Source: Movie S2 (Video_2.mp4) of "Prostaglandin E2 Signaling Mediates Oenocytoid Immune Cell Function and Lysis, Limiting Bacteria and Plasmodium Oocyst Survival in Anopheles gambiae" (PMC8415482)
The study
The authors examine a PGE2 receptor in the mosquito Anopheles gambiae and test what PGE2, a lipid signalling molecule, does in its hemocytes (immune cells), especially oenocytoids, a non-phagocytic type associated with prophenoloxidase production.

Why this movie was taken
It follows one live oenocytoid after PGE2 is added; a companion movie shows the control without PGE2. Hemolymph was perfused in PBS from naïve mosquitoes 3-4 days old, mixed with an equal volume of PGE2 (final 2 µM), sealed under a coverslip and recorded for one hour on a Nikon 50i microscope. No fluorescent marker or stain is described; the image appears to be plain transmitted light. Single panel, cropped and sped up. The title text over the opening frames is an overlay. The printed clock (lower left) runs from 00:40:00 to about 00:50:50, apparently h:min:s. Scale bar 10 µm.

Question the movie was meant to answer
What, if anything, happens to the form of an oenocytoid during this interval of exposure to 2 µM PGE2, and when?

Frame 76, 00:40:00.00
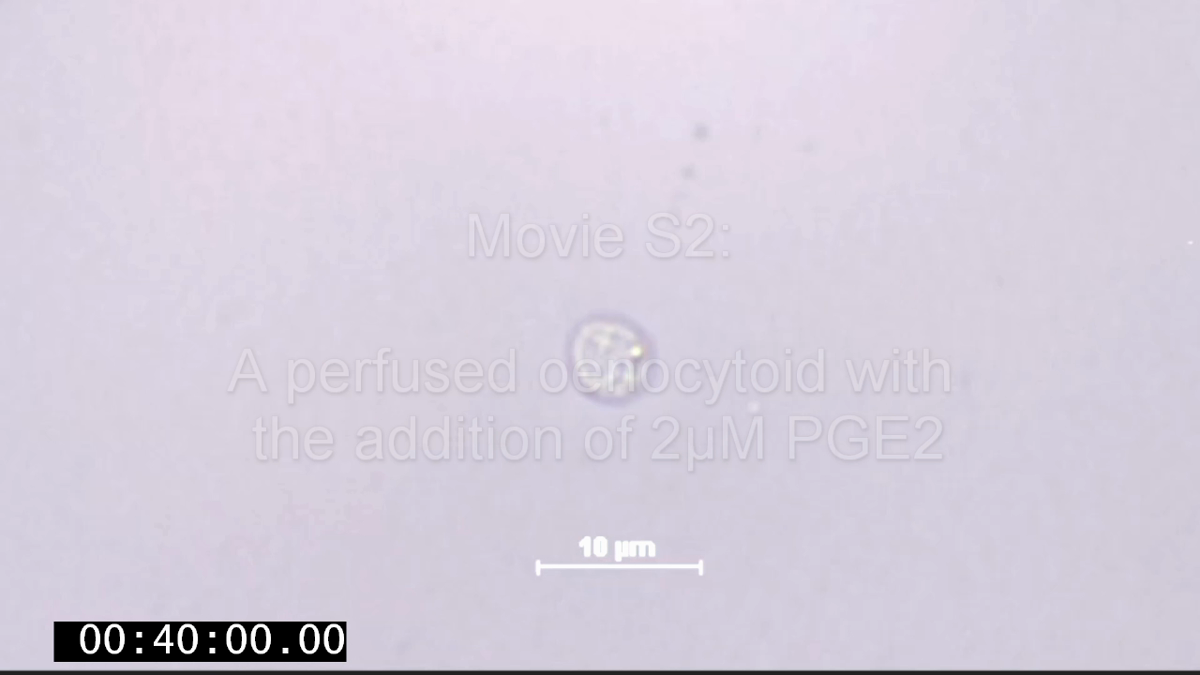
Oenocytoids are round, non-phagocytic hemocytes that circulate in mosquito hemolymph and are associated with making prophenoloxidase, the inactive precursor of the enzyme that drives melanization. In other insects they release it by rupturing: *Drosophila* crystal cells do so after injury (PMC4006879), and in a moth, PGE2 acts through its receptor on oenocytoids to promote their lysis, which needs an ion cotransporter (PMC7912528). PGE2, a lipid made from fatty acid precursors, acts on such cells through a G-protein-coupled receptor, which typically signals through cAMP or calcium. The experiment asks whether that signal alone, without a pathogen, changes the form of a cell from a naïve mosquito.

At this point the oenocytoid is intact and rounded, about 5 µm across, with a continuous smooth boundary that suggests the plasma membrane still holds its contents. By the scale bar it is smaller than the 8-15 µm reported for *A. gambiae* oenocytoids (PMC10799387), so its identity rests on the authors' label. It has not spread or put out visible protrusions. The cytoplasm looks granular and unevenly refractile, with one especially bright inclusion near the edge and a dark spot against it, possibly the two sides of one granule or lipid droplet; no nucleus can be picked out with confidence. If the clock counts from PGE2 addition, the cell has kept this form through about 40 minutes of exposure, so any visible response is either slow or has not begun. Earlier changes cannot be excluded.

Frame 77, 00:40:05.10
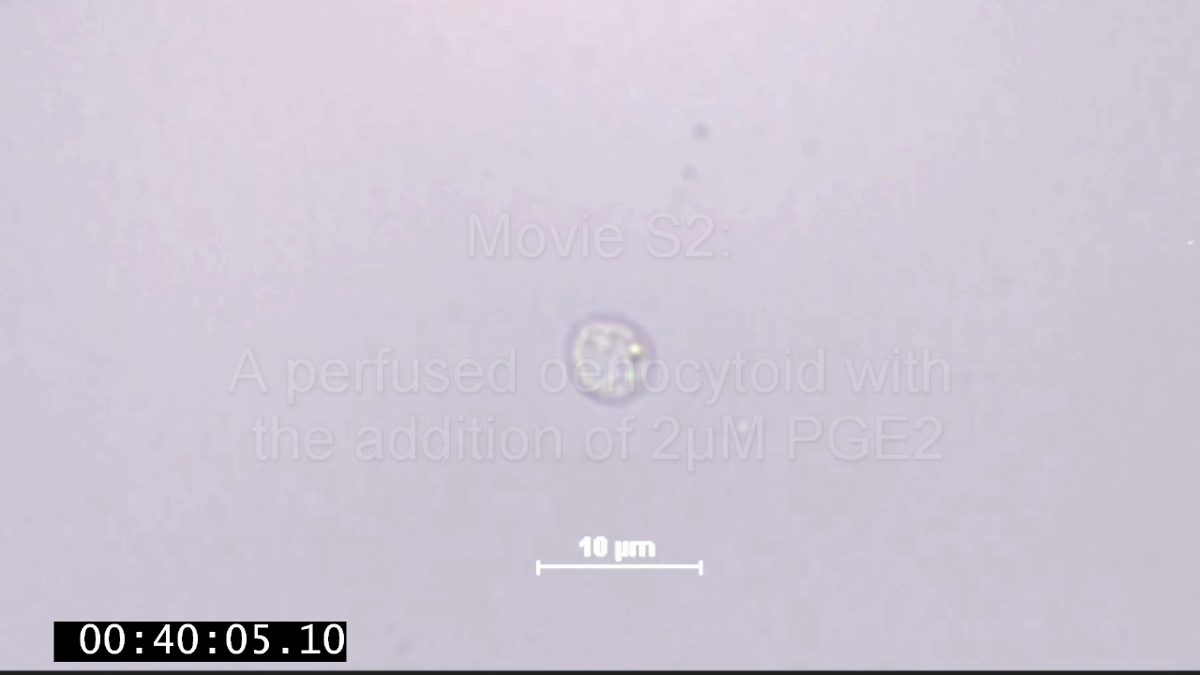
The oenocytoid keeps its resting form over these five seconds. It has the same rounded outline and diameter and an unbroken edge, and its bright inclusion stays at the same place near the membrane, so neither swelling, blebbing nor leakage of contents is visible. The slight differences in its granular interior are too small to read as cytoplasmic rearrangement, especially with the title lying over the cell, and the shift in background tone is illumination, not material released by the cell.

Five seconds is enough time for calcium or cAMP signalling to change inside a cell, but unlabelled transmitted light would not show it. The stable form therefore tells us only that the cell is not yet visibly losing its integrity; it does not show whether the PGE2 receptor is active. It does give a short baseline against which a later change in shape or contrast can be judged.

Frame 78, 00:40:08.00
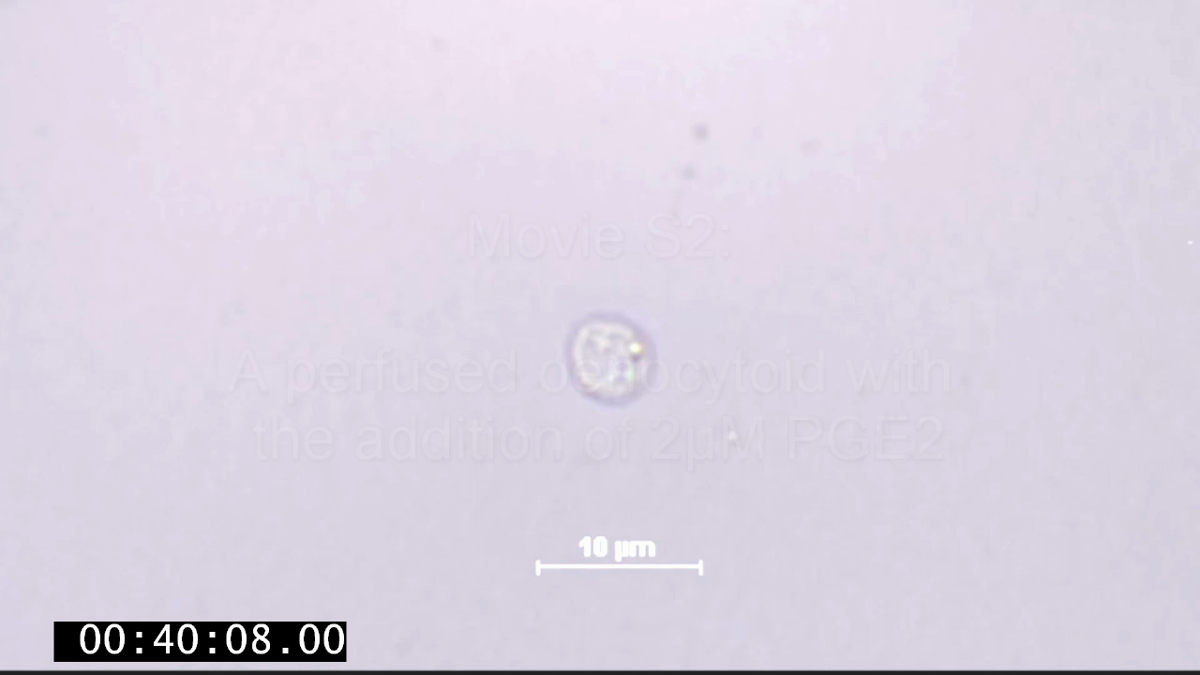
The oenocytoid still holds its resting form three seconds later: its outline is round and unbroken, its diameter is unchanged at a little over 5 µm, and no bleb or escaping material appears at its edge. With the title fading, its interior is easier to see and keeps the same coarse, granular texture, so there is no sign yet that the cytoplasm is thinning or clearing.

The bright inclusion has stayed beside the membrane, while a small free particle in the surrounding fluid has shifted by nearly a micrometre. The inclusion is therefore probably held by crowded cytoplasm or the cytoskeleton, and the cell itself has probably settled on the glass. If the cell later loses its internal organization, displacement of this inclusion could be an early visible sign. PGE2 signalling may already be active inside, but it has produced no change in form here.

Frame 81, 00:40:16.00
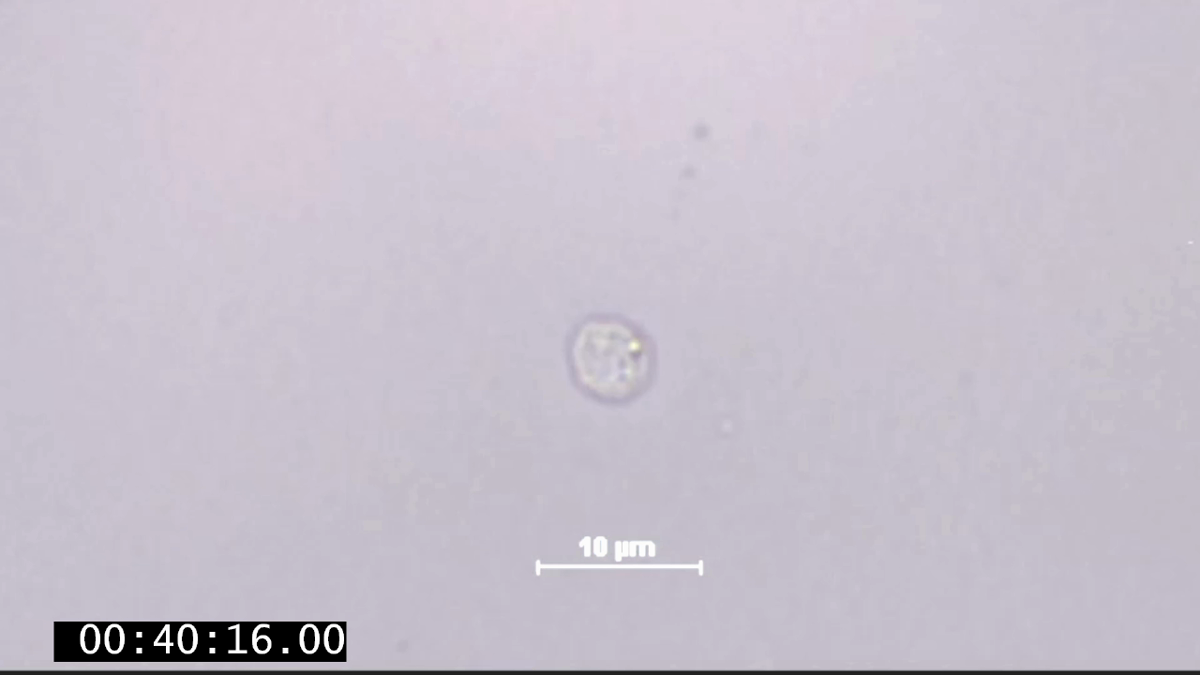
The oenocytoid remains intact through these eight seconds. Its rounded edge is continuous, its diameter holds at just over 5 µm, and its granular interior still fills the cell, so there is no visible osmotic swelling, membrane blebbing or emptying of the cytoplasm. The slightly duller interior follows dimming of the whole field and is not evidence that the cell has lost material.

The free particle near the cell drifts about a micrometre away and then back, which fits Brownian motion better than a steady current. The surrounding fluid is therefore probably almost still, and material leaving the cell could be expected to linger nearby, at least if it were particulate; none is seen. Dissolved protein could escape unseen in transmitted light. The bright inclusion stays beside the membrane, so the cell's internal organization still appears to hold it, and any PGE2 signalling has not yet become a change in form.

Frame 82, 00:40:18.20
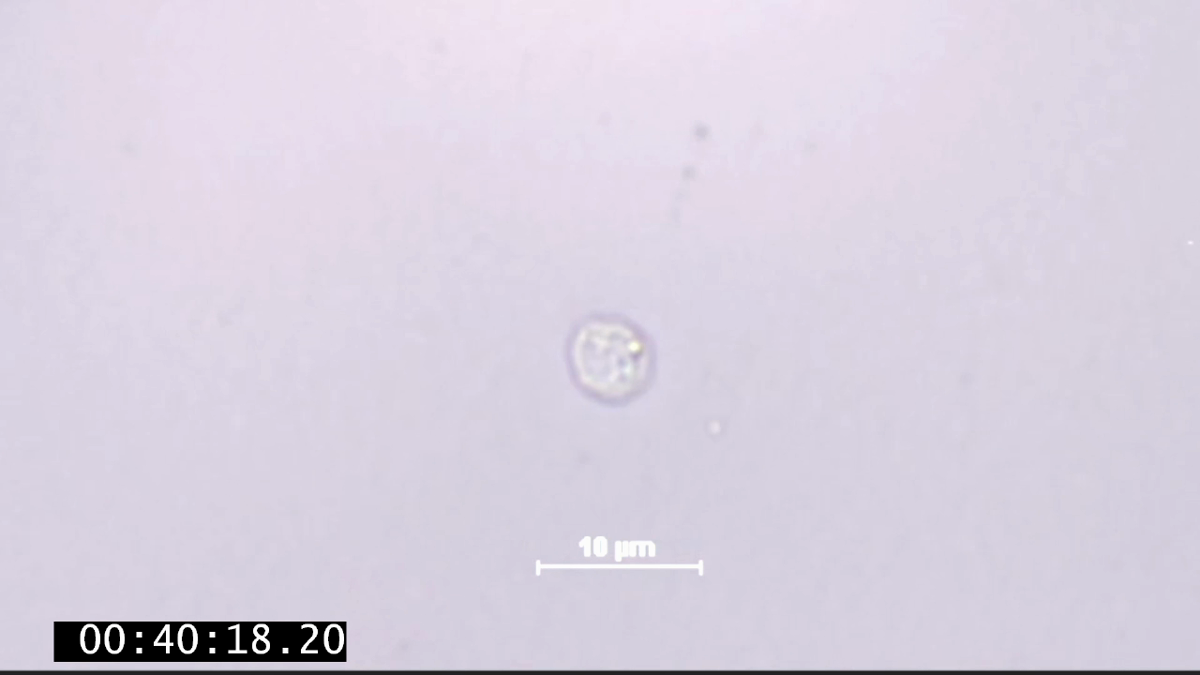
The oenocytoid shows no visible change in form over these two seconds. Its edge is still round and unbroken, its diameter is just over 5 µm, and the bright inclusion sits at the same place beside the membrane. The interior brightens together with the whole field, which supports the earlier reading that its previous dullness came from illumination and not from loss of cytoplasm.

The free particle outside has moved again, by roughly half a micrometre, while the cell and its inclusion have not. The cytoplasm therefore still appears to hold its contents in place, and the membrane is probably still an effective barrier, although a small leak of ions or soluble protein would go unseen here. Any PGE2 response at this point remains below what transmitted light can show, and the cell has not visibly begun to rupture.

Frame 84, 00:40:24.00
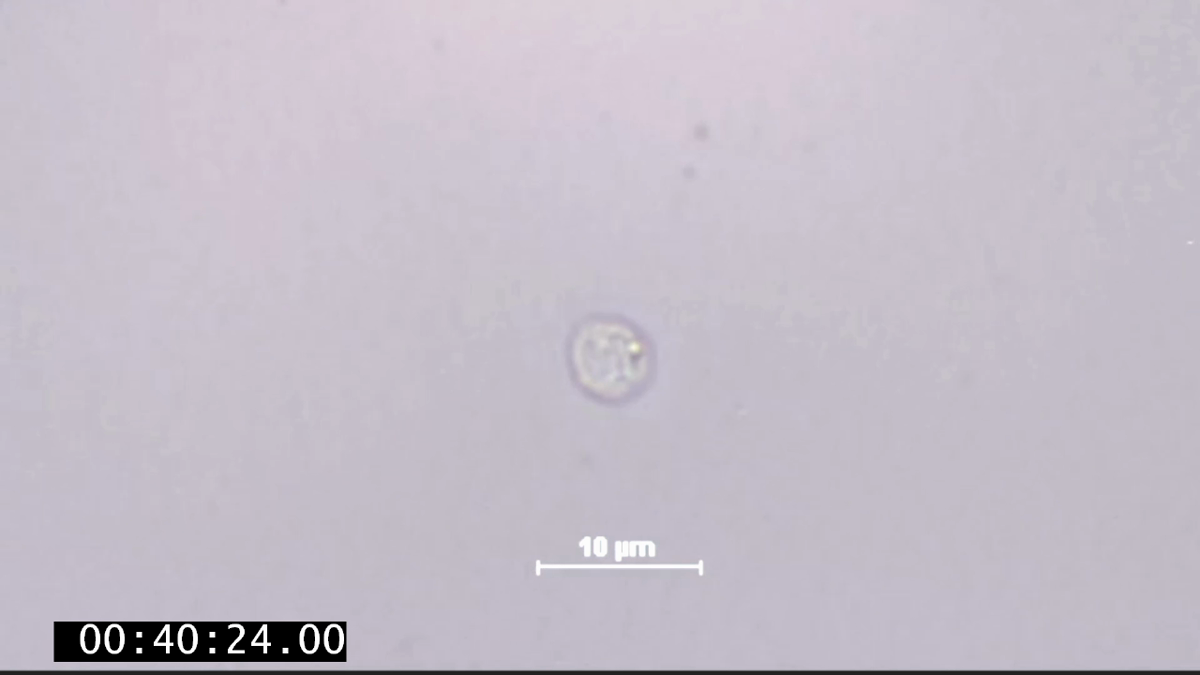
The oenocytoid stays intact for another six seconds: its rounded edge is unbroken, its diameter still just over 5 µm, and its granular interior fills it. The duller cytoplasm again follows dimming of the whole field, so it is not evidence of lost contents.

The bright inclusion remains beside the membrane, with the dark spot that has adjoined it since the start. The pair has kept its position and spacing, and the dark side is no deeper than before, so this is probably the bright and shaded face of one refractile body held in place by the cytoplasm, and there is no sign of internal reorganization. The free particle outside has moved farther from the cell, by nearly 2 µm, and has become very faint, probably because it drifted out of the focal plane. The cell stays put while the particle wanders, which still fits a settled cell in nearly still fluid. No visible step toward rupture has occurred.

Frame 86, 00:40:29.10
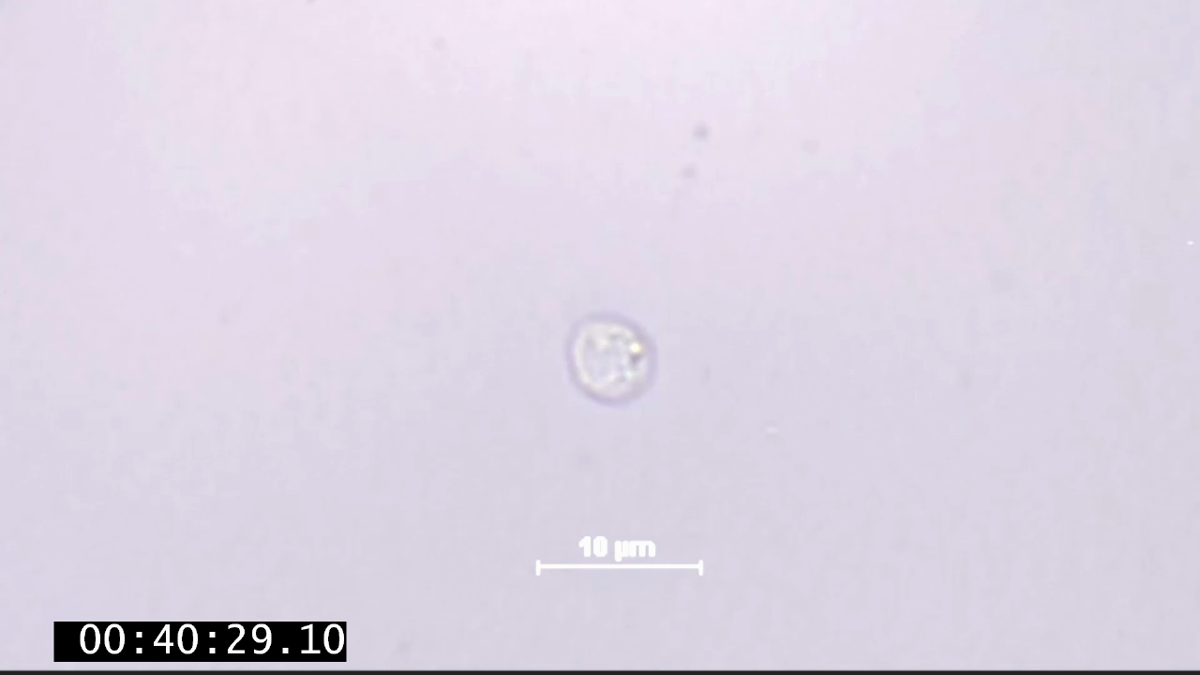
The oenocytoid still has not changed form over these five seconds. Its boundary is round and unbroken, its diameter remains just over 5 µm, and its granular cytoplasm fills it, with no bleb or particulate material outside. The brighter interior follows brightening of the whole field, so the cytoplasm is not clearing.

The bright inclusion and the dark spot against it persist together through the change in light, as expected if they are the lit and shaded sides of one refractile body, although two neighbouring granules remain possible. The pair keeps its place beside the membrane, so the cytoplasm still appears to hold its contents in position. If PGE2 signalling is active, it has not yet visibly disrupted the membrane or this internal order.

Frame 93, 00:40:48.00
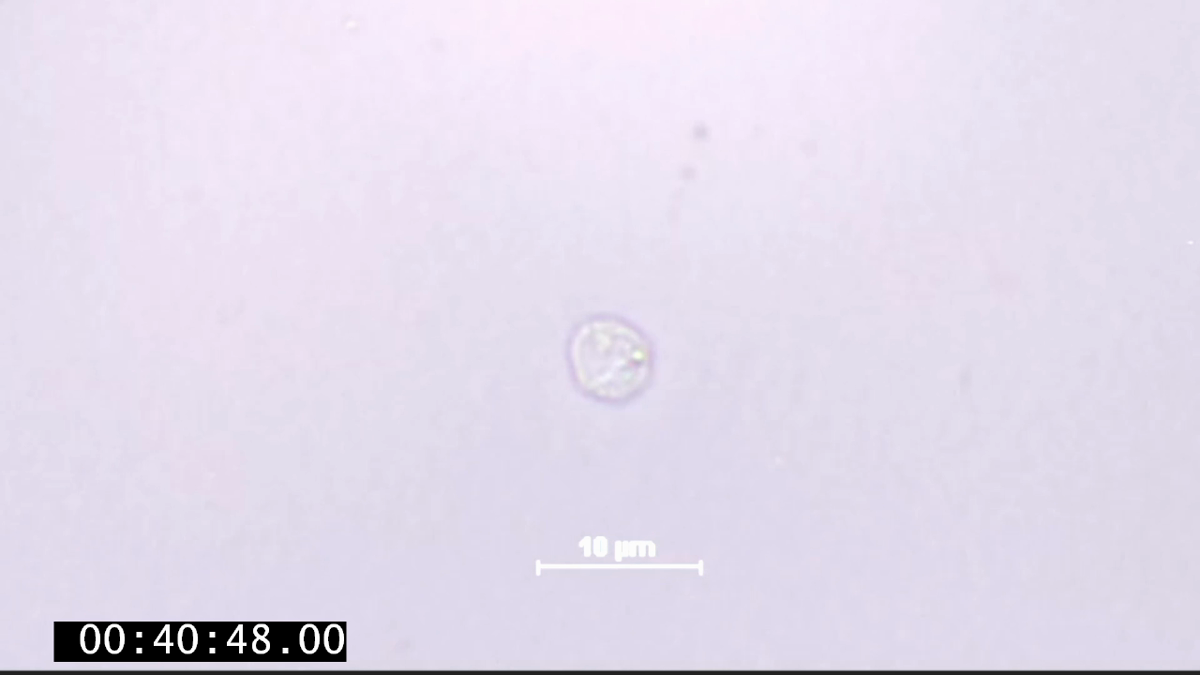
The oenocytoid remains intact over these nineteen seconds, but its refractile inclusion begins to move. The inclusion and its dark partner creep together along the membrane by about 0.45 µm, a little in each successive image. That gradual, joint travel fits real movement of one body, by cytoskeletal activity, loosening cytoplasm or a slight roll of the cell, better than a change of focus.

A small focus change does occur about three seconds in, when the rim thins and the inclusion dims abruptly, so the softer interior texture is not evidence of lost cytoplasm. The edge is continuous, the diameter holds at just over 5 µm, and no bleb or released particulate material lies outside. The membrane therefore still appears to hold the cell together, with no visible swelling. The movement is small and cannot be assigned to PGE2.

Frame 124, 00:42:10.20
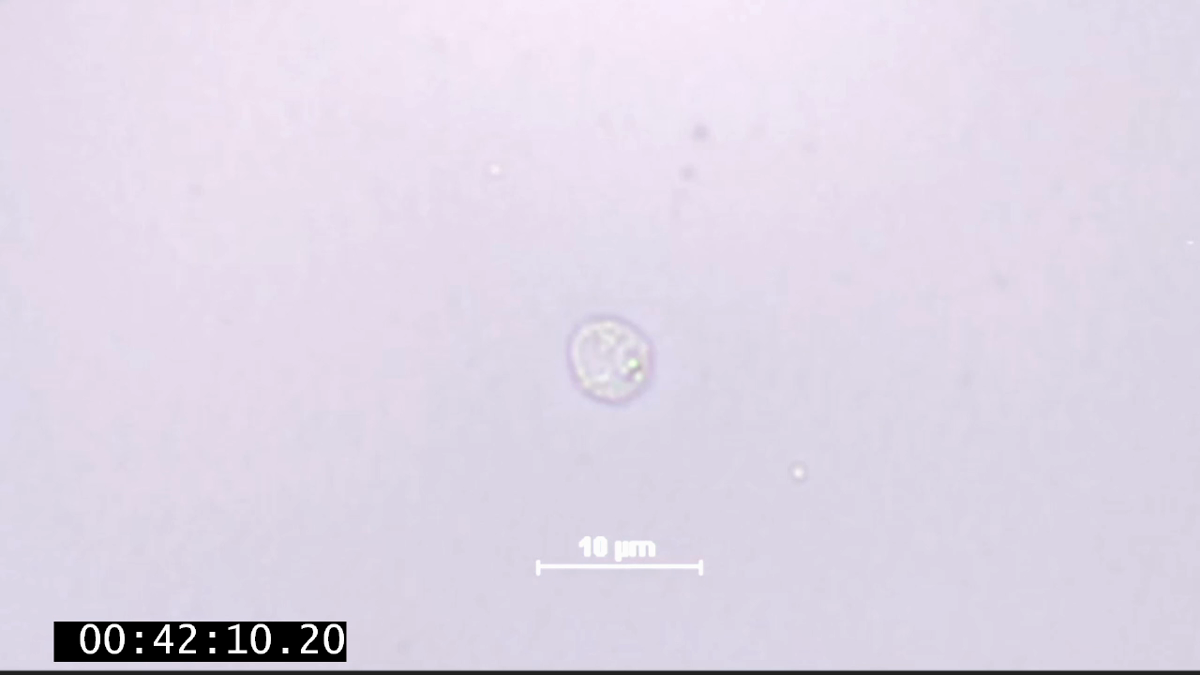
The oenocytoid stays intact over these 82 seconds, but its interior is slowly rearranging. The bright inclusion creeps about half a micrometre further along and slightly inward from the membrane, and the streaks that crossed the lower cytoplasm give way to a paler, smoother central area with granules around it. The small particle outside comes to rest at about 00:40:53 and then stays equally sharp, so the focus is steady and this rearrangement is real.

Cytoskeletal remodelling or loosening of the cytoplasm could move the inclusion and granules, but slight rolling of the cell would look similar. Without the control, neither can be assigned to PGE2. The diameter stays just over 5 µm and the edge is continuous, so there is no visible swelling or rupture. The particle has probably stuck to the glass, and no frame shows the cell ejecting it.

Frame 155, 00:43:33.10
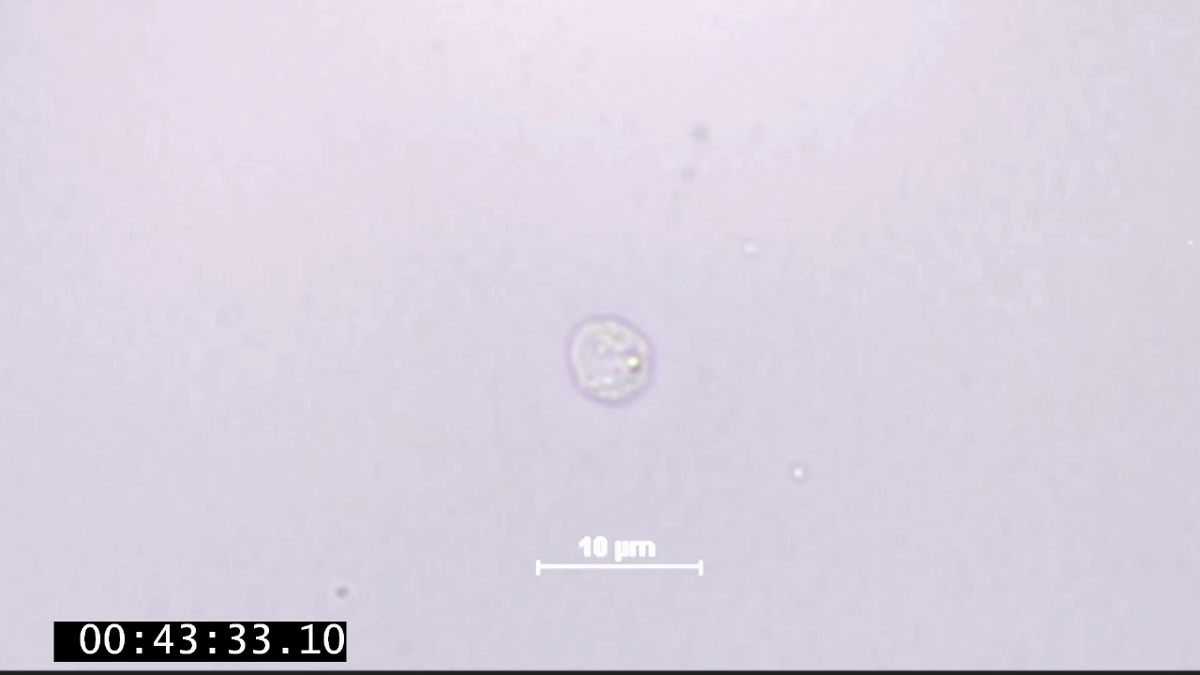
The oenocytoid remains intact over these 83 seconds while its internal granules keep changing their arrangement. Bright granules below the centre come and go, and the coarse strands in the upper cytoplasm give way to a finer, more broken texture. The refractile inclusion keeps nearly the same place near the membrane. Whole-cell rolling, raised in the last note, should have carried it along with the granules, so local movement within the cytoplasm is now somewhat more likely, although granules passing through the focal plane could look the same.

Such movement could come from thermal jostling or cytoskeletal activity in a living cell, and does not by itself indicate a PGE2 response. The cell has not visibly begun to lyse: its diameter stays just over 5 µm, its edge is continuous, and no bleb forms. A small particle appears a few micrometres away late in the interval, but it is not seen leaving the cell and probably drifted in through the fluid.

